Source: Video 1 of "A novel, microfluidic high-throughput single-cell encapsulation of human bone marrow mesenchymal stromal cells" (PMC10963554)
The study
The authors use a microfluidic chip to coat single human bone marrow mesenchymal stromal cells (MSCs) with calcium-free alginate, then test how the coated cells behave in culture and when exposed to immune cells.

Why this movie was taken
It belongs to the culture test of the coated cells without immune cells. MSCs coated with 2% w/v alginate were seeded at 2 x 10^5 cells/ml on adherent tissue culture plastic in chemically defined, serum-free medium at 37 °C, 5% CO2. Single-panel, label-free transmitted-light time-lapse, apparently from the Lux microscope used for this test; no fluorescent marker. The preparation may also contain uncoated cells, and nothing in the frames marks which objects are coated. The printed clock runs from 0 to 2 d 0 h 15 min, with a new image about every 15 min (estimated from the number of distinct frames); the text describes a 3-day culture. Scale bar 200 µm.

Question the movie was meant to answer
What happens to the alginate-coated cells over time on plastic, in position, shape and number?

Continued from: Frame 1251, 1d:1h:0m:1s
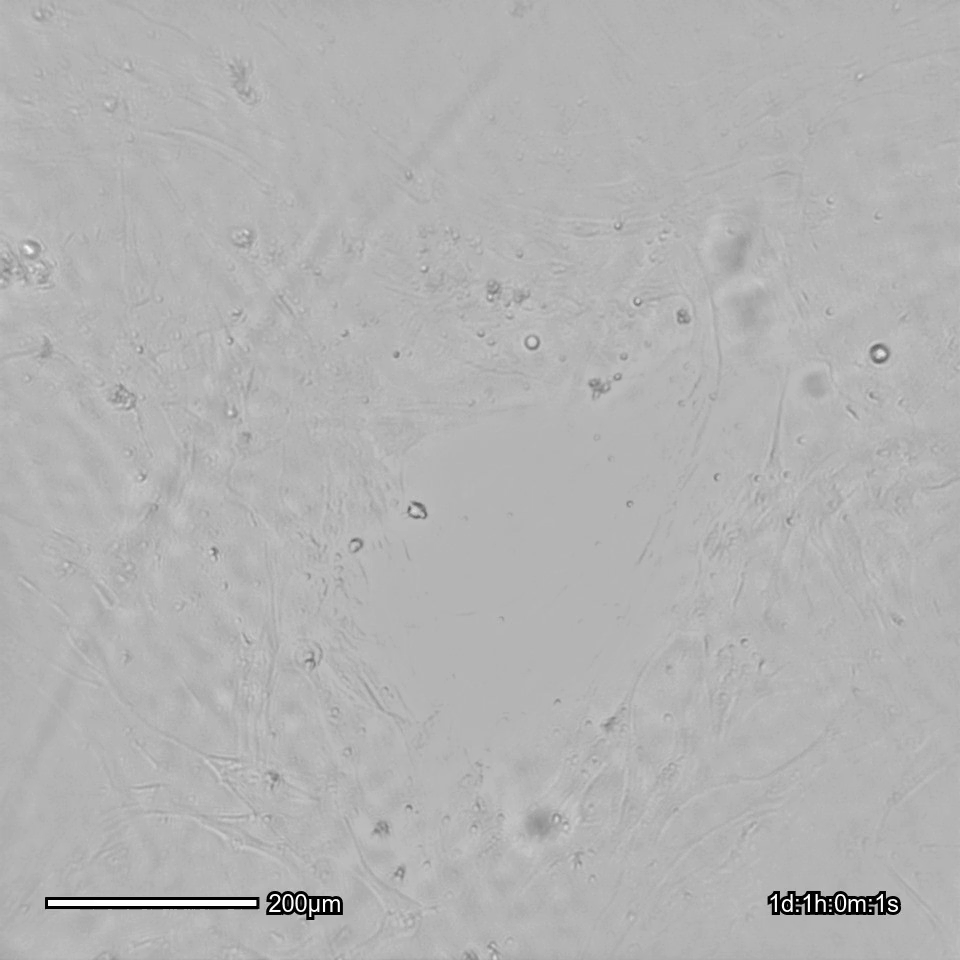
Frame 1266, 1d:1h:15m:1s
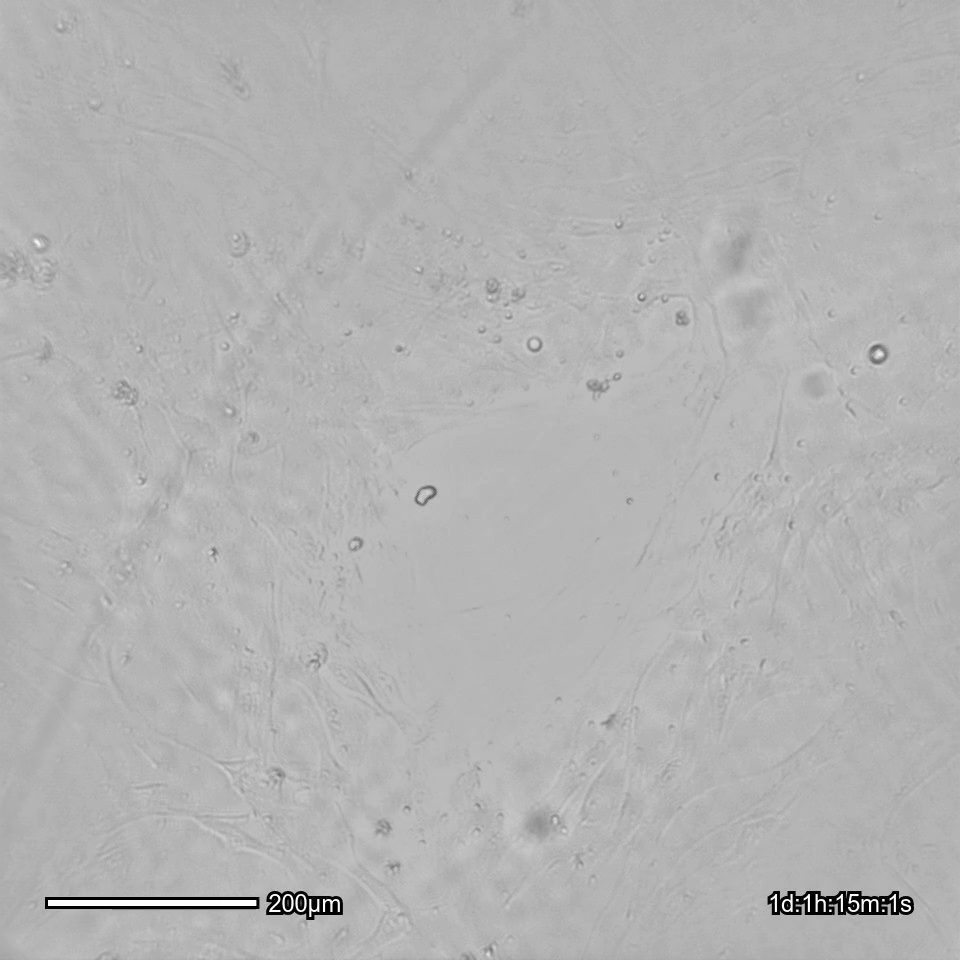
The spread MSCs hold their places over this quarter hour: the spindles beside the smooth central area keep their shape and no cell is seen letting go or crawling in, so adhesion and tension are probably near balance, or change is too slow to show. The focus of the field shifts slightly, and fine streaks and broader pale bands become a little easier to see within the smooth ground. They could be edges of very flat cells, or fibres left on the plastic; together with the faint texture they make it likely that cells lie there with almost no contrast.

The restless bright cell is the clear change. It moves about 15 µm and turns from angular to a smooth bean shape, while the smaller round body nearby and most specks hardly move. That contrast argues against stage shift or uniform flow and fits cortical contraction with weak adhesion, although a loosely held cell could also be tugged. It shows no furrow completing and no flattening, so neither division nor MSC-like spreading is supported.

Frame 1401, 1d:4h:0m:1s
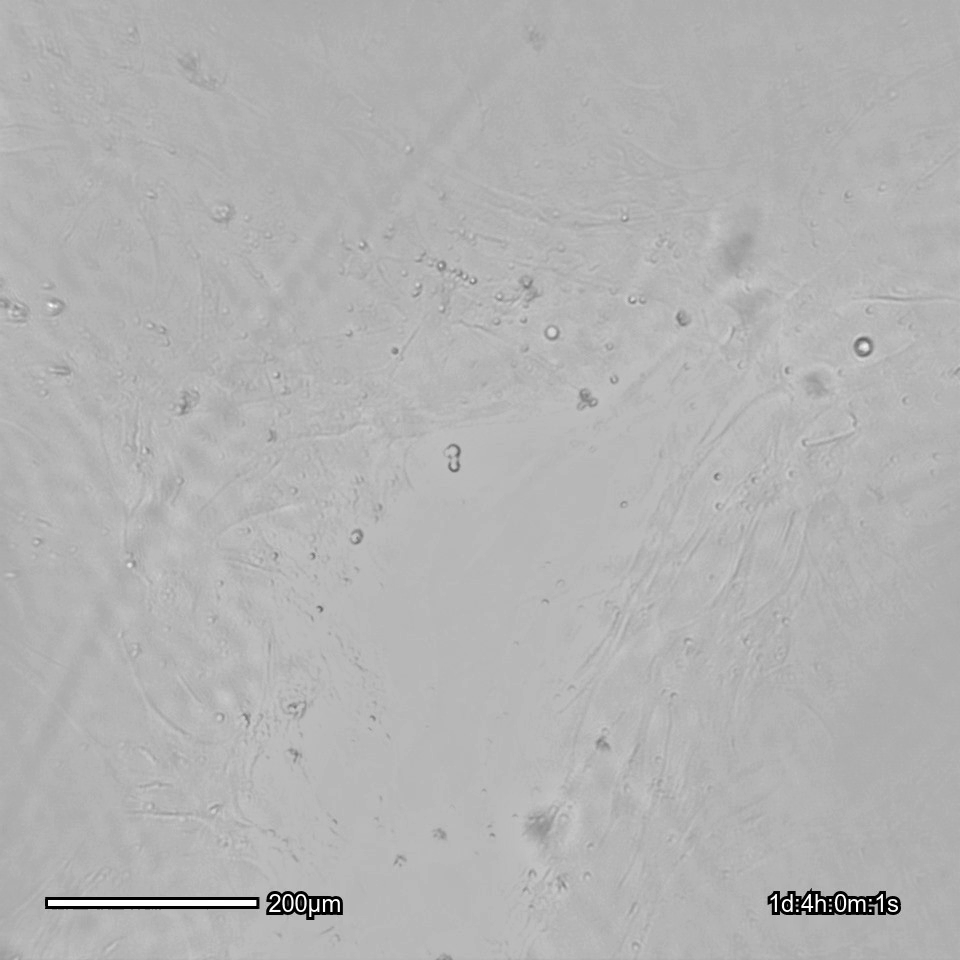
The spread MSCs keep crawling and aligning, while the area in which they can hardly be seen now runs to the bottom edge. The long lower-left spindles fade early, mostly by 1 h 45 min on the clock. Because focus shifts several times in this interval, and faint bands remain visible in the smooth ground, their fading is more likely lost contrast than failed adhesions, although some local retraction is possible. On the opposite side, spindles form a nearly parallel bundle, probably aligned by tension and shared edges. One granular body moves about 50 µm across apparently bare ground, which is easiest to explain if an unseen flat cell carries it; another on the lower left shifts about 55 µm.

Above the smooth area, one spindle draws into a compact, angular body at 3 h 15 min and is long and thin again 15 minutes later. Mitotic rounding is possible, but no clear pair follows.

The bright cell moves about 35 µm and is two-lobed from about 2 h 30 min. This longer-lasting waist keeps division open, but unequal lobes and no separation leave it unproven. The round body near the right edge shifts only about 15 µm, still unspread.

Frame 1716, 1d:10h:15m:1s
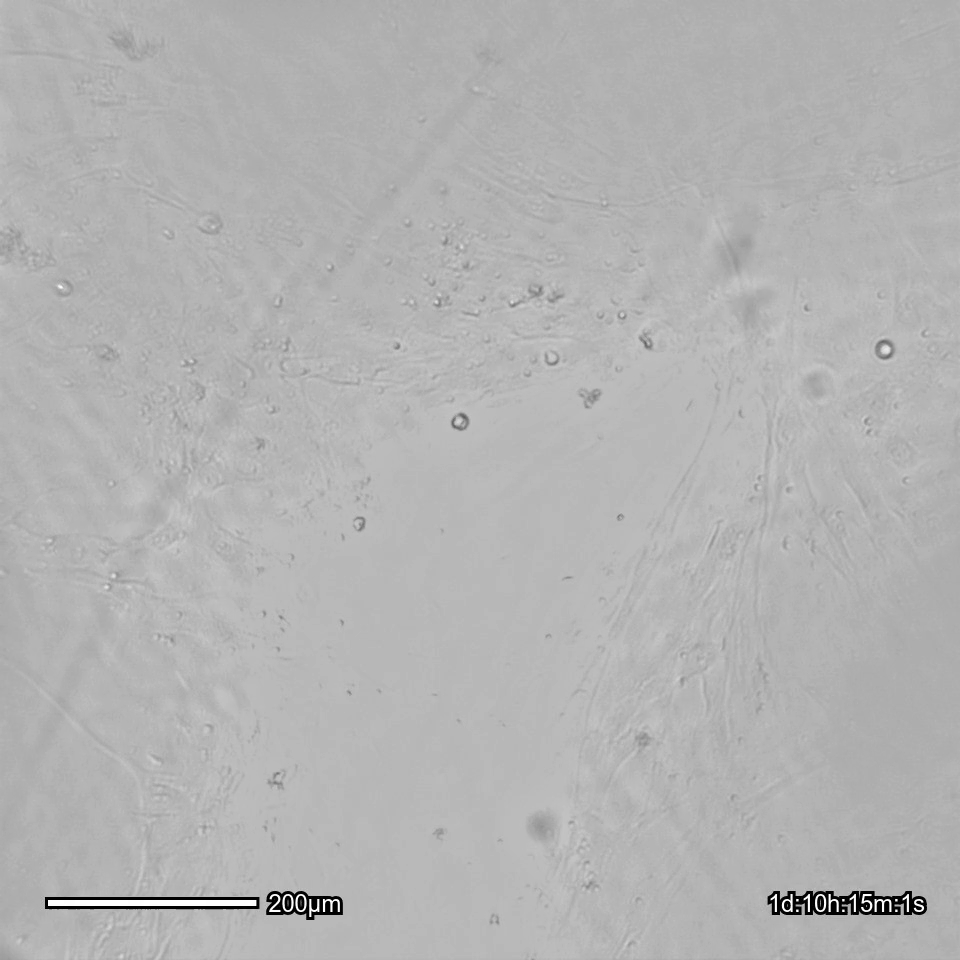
The MSCs are now dividing. Between 6 h 15 min and 8 h 15 min on the clock three flat cells, on the left, toward the upper left and just above the restless bright cell, each draw into a compact body, become two adjacent or separated bodies 15 minutes later, and flatten again within another image or two. In the upper-left cell a bar across the rounded body looks like a metaphase plate. Mitotic rounding, in which adhesions are let go and the cortex stiffens while the spindle forms, followed by cytokinesis and re-spreading, explains the brief bright stage. Another cell in the right-hand bundle rounds at 8 h 15 min, with no clear pair.

At 5 h 15 min a cell about 28 µm across rounds up in the middle of the smooth central area and is gone from view 15 minutes later. Flat MSCs therefore occupy at least part of that ground almost invisibly, so its apparent widening does not measure retreat. Nearby spindles on the right lengthen into a fan, probably under tension.

The restless bright cell draws its smaller lobe back in by 7 h and stays single and round from 8 h, so its long-lasting waist was not a division. It shifts about 45 µm and is now quiet: resting, entering mitosis or dying are all possible. The round body near the right edge stays unspread.

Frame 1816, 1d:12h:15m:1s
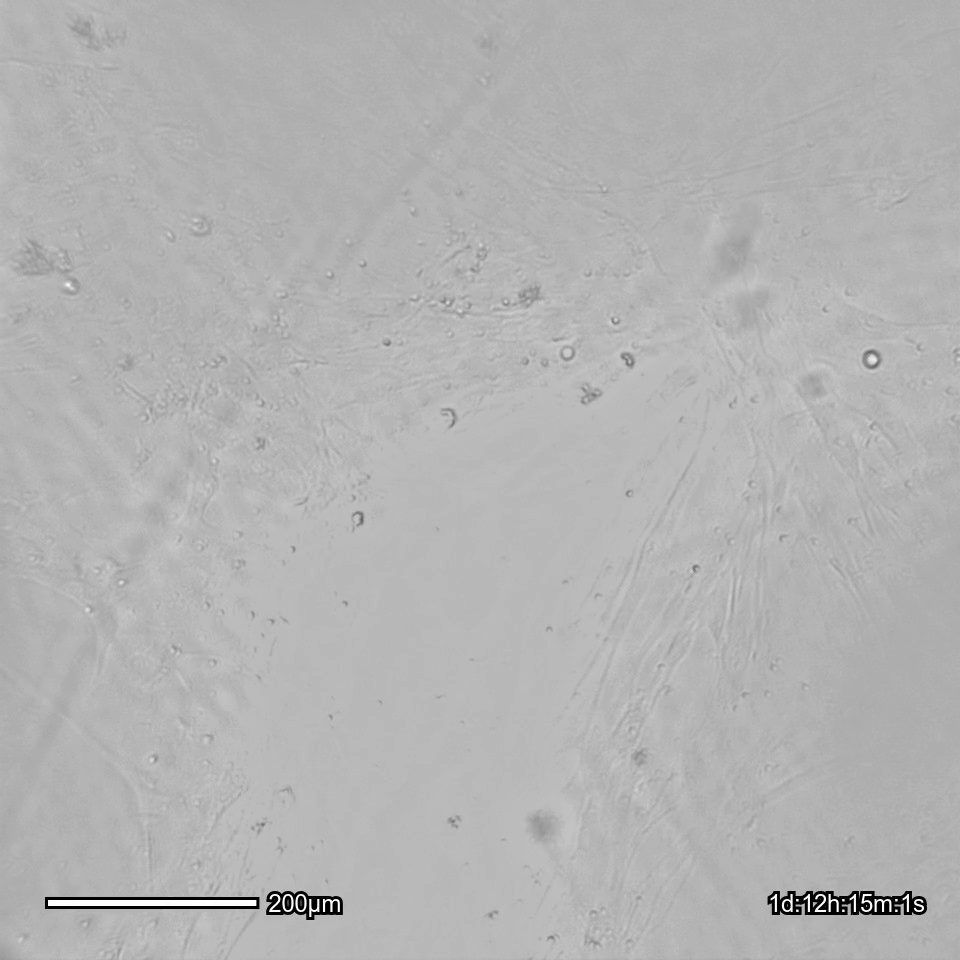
The spread MSCs go on dividing. In the upper band one flat cell rounds with a bar across it at 10 h 30 min and is two bodies at 10 h 45 min; a second, further right, rounds at 10 h 45 min and has split by 11 h; both pairs flatten within an image. Two more cells round on the left at about 11 h and are followed by neighbouring flat patches, so they probably divided too. These cells are flat before and after, which means they have strong anchorage and enough growth signals even without serum. To the right, a thick strand bends and thins and processes re-form from the upper anchor, as crawling cells exchange adhesions. Granular bodies in the upper band gather into one clump, and the two upper-left clumps each move about 30 µm in opposite directions, again implying local traction.

The formerly restless bright cell changes differently. It is round until 11 h, lobed by 11 h 30 min, then loses its bright edge and is a low-contrast crescent by 12 h. No daughters appear and no lamella spreads from it. Collapse in death is the likeliest reading; an opened gel shell or a poor late attachment is possible. The bright round cell near the right edge stays unspread.

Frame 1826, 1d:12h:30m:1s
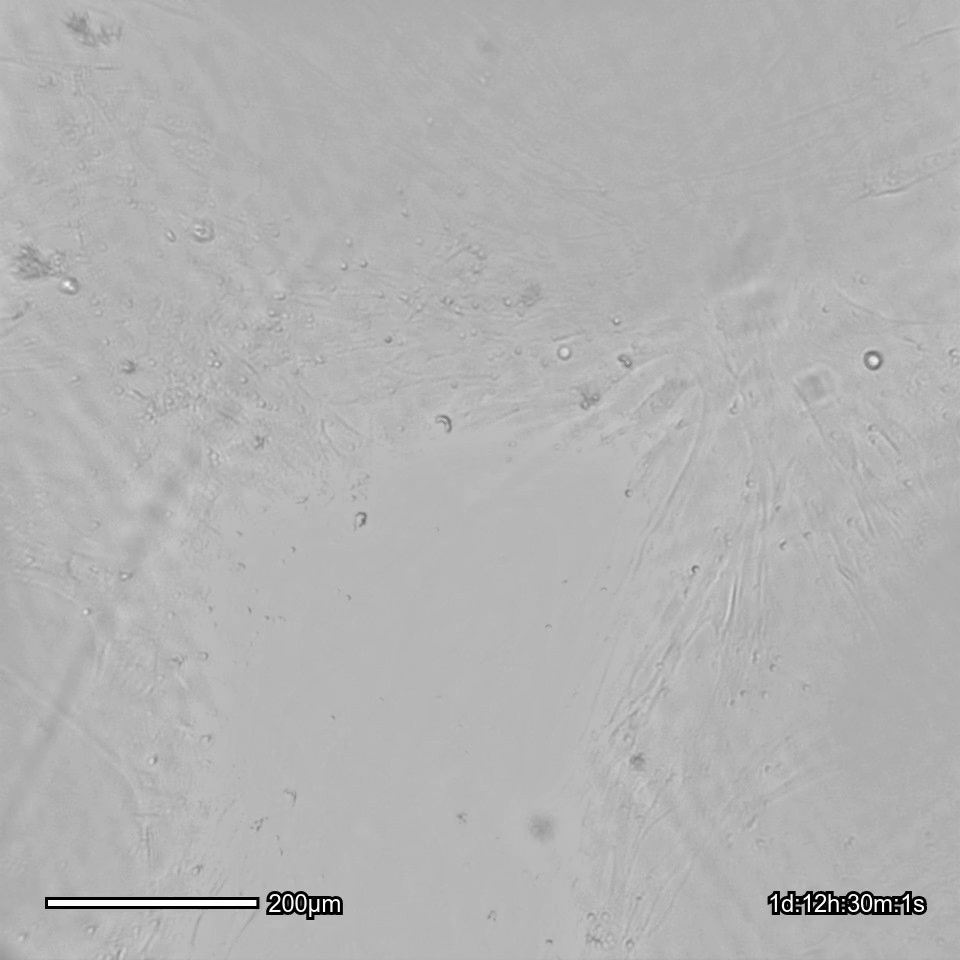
The spread MSCs at the upper-right corner of the smooth area become visible as a textured cell body with tapered processes, but they did not move there. Covering some 40 µm or more in 15 minutes would be fast for MSCs, and scratches, smudges and fine texture change sharpness across the whole field at the same moment, so focus has stepped. The cells were already lying there, flat and nearly without contrast. This is direct evidence that the edge of the smooth area marks where cells can be seen, and not where the layer ends. The gap-side spindle just below looks more curved and its lower end fades for the same reason, although a small change in tension cannot be excluded.

The crescent-shaped body moves under 10 µm and keeps its hooked outline without gaining a lamella. That slightly weakens late spreading in favour of a collapsed cell or emptied shell. The bright round cell is unchanged, and no new division is seen in this quarter hour.

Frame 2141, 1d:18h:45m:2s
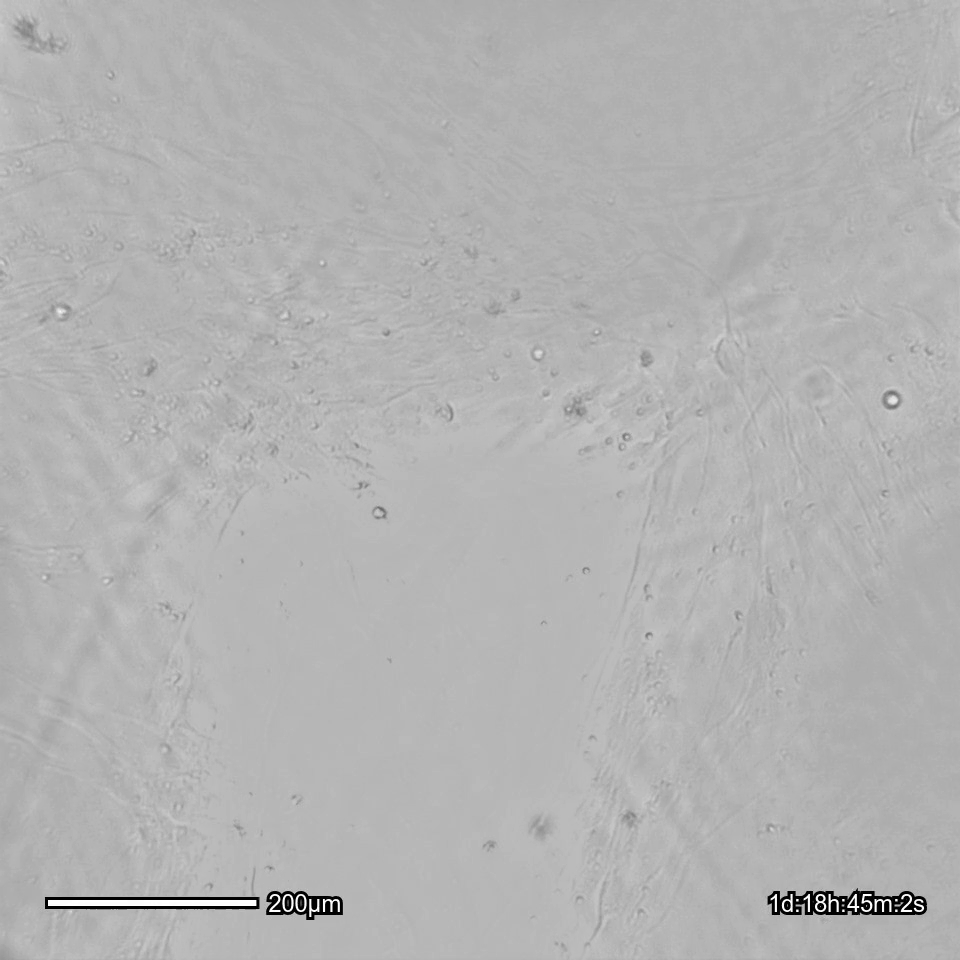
Division is the main event among the spread MSCs. At least six flat cells round up and become two: at the upper edge of the smooth area by 15 h 15 min, at its upper-right corner by 17 h 15 min, in the lower right bundle by 17 h 30 min, in the upper-left band by 18 h, toward the top by 18 h 15 min, and inside the left part of the smooth area by 18 h. That last one shows the ground is not empty: a faint spindle narrows there at 17 h 45 min, becomes two small rounded bodies, and two faint streaks follow. Two further cells round briefly at 17 h and 18 h, probably also in mitosis. The daughters flatten within one image, so attachment is fast once cells are adapted to the plastic.

Aligned spindles on the right form a long taut edge, and a smooth concave edge appears on the left, both fitting actomyosin tension between anchors. Traction still shifts cargo: one left clump leaves view and the granular body at the lower right travels roughly 50 µm, then stalls. A rounded body at upper left becomes a ragged patch after 16 h 30 min: late spreading or disintegration. The crescent becomes a small granular body and gains no lamella. The bright round cell drifts about 50 µm, undivided and unspread.

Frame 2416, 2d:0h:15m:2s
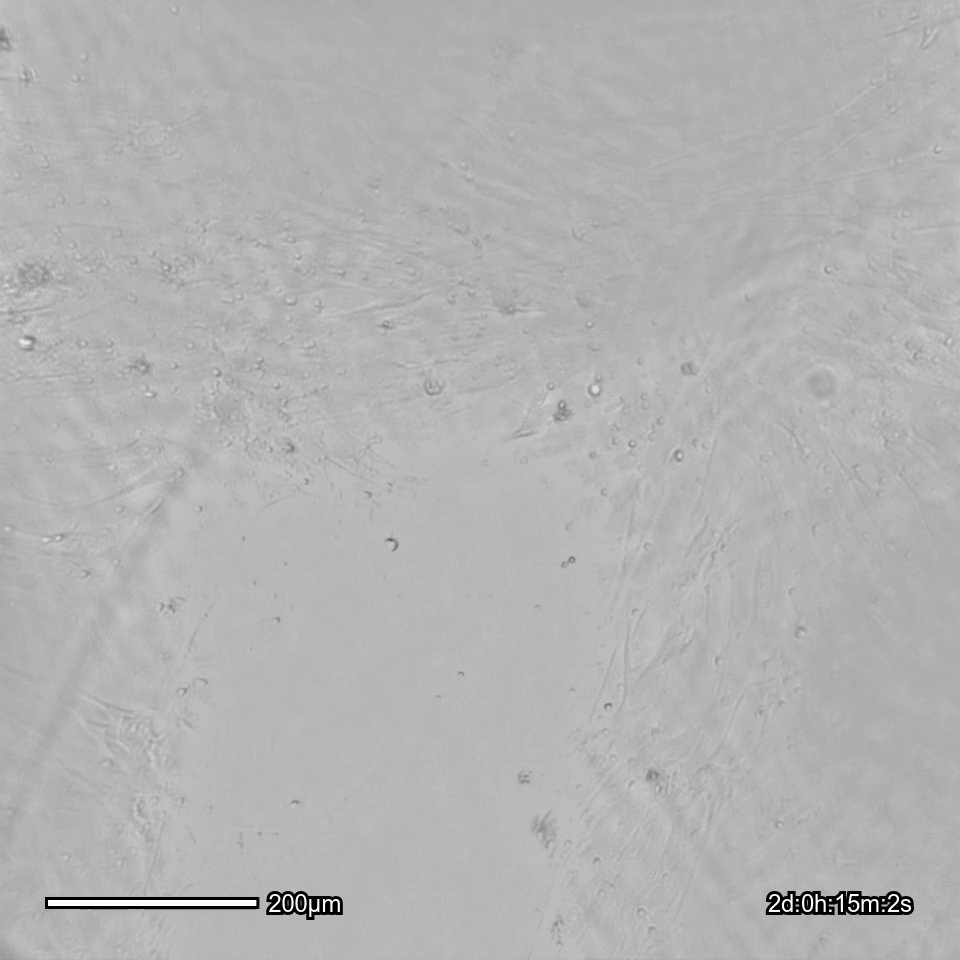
The spread MSCs keep dividing and rearranging to the end. Pairs of rounded daughters appear at 19 h near the upper-right corner, at 20 h 15 min toward the upper left, at 21 h 45 min in the upper band, where the parent showed a bar like a metaphase plate, and at 23 h 45 min beside the small granular body above the smooth area. Another cell rounds at 20 h near the upper right and has probably divided by 20 h 15 min. Each pair flattens quickly. Around the smooth area the long right-hand edge frays into shorter processes, as changing tension and protrusion would produce; the area itself still reflects visibility as much as cell position.

Traction is reversible: the left clump that had left view apparently returns by 20 h 30 min. Two granular bodies near the lower right move tens of micrometres, one across seemingly bare ground, supporting a hidden flat cell.

The bright round cell near the right edge, unspread since it came into view, loses its bright edge between 20 h and 20 h 15 min and leaves a granular patch about 30 µm wide that persists for over three hours. It attached late or died; the patch never spreads thinly. The former crescent stays granular and unspread.

By two days most visible MSCs are anchored, mobile and proliferating. Coating remains unmarked, so these frames cannot establish escape from alginate.

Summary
Bone marrow MSCs grip plastic through integrins, flatten by actin-driven protrusion, then pull on their adhesions with actomyosin. Alginate, which lacks integrin-binding sites, could delay this. At 0 h the cells were sparse and rounded; by 1 h 15 min most had begun to spread. At 1 h 30 min a different patch of plastic came into view, so cells cannot be followed across that point. Afterwards, compact bright cells fell from about twenty to about nine by 6 h 15 min and about three by 12 h 30 min; a dozen or so could be followed as they flattened into thin or granular patches. The spread MSCs elongated, aligned, crawled and carried granular bodies. From about 1 d 6 h, flat cells rounded up, split in two and re-spread: about fifteen divisions are clear by 2 d 0 h 15 min, with several more probable. A smooth area seen centrally from 22 h 30 min was not a cell-free gap: it jumped about 300 µm when focus shifted, and cells rounded and divided inside it.

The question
The movie answers this partly. For position and shape, most cells in this preparation anchored, flattened and became mobile: compare 0 h, 6 h 15 min and 1 d 1 h. Some waited hours before flattening, and a few stayed round, including one bright cell until 1 d 20 h. For number, the cells proliferate: pairs of daughters appear at, for example, 1 d 7 h 30 min, 1 d 10 h 45 min, 1 d 18 h and 1 d 23 h 45 min. A total count is not possible, because the field changed at 1 h 30 min and flat cells near focus have almost no contrast. Because coated and uncoated cells are not distinguished, neither spreading as escape from alginate nor rounding as retention by it can be shown. The movie stops short of the described third day.

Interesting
First, clear divisions begin only around 30 h and then continue. The cells may have needed time to re-enter the cycle after detachment, encapsulation and serum-free plating. The onset is well supported in this one field, its cause is not. Fluorescent alginate with a cell-cycle reporter would show whether the dividing cells were ever coated.

Second, one bright cell repeatedly changed shape without spreading, most clearly from 18 h 45 min to 1 d 7 h, then rounded and collapsed into a crescent by 1 d 12 h, leaving a small granular body. It could be a blebbing MSC, a marrow leukocyte or a cell on its way to death; I am moderately sure it was alive while active. A different bright cell near the right edge stayed round for over 40 h and then became a granular patch. Live CD45 and CD105 staining, a death dye and faster imaging would separate these outcomes.

Third, granular bodies moved in opposing directions, sometimes across ground that looked bare. Since cells divide in that ground, flat cells hidden by low contrast probably carried them. Phase-contrast or membrane-labelled imaging, with a focus series, would show the true extent of the layer, and death markers would show whether the bodies are cell remains.

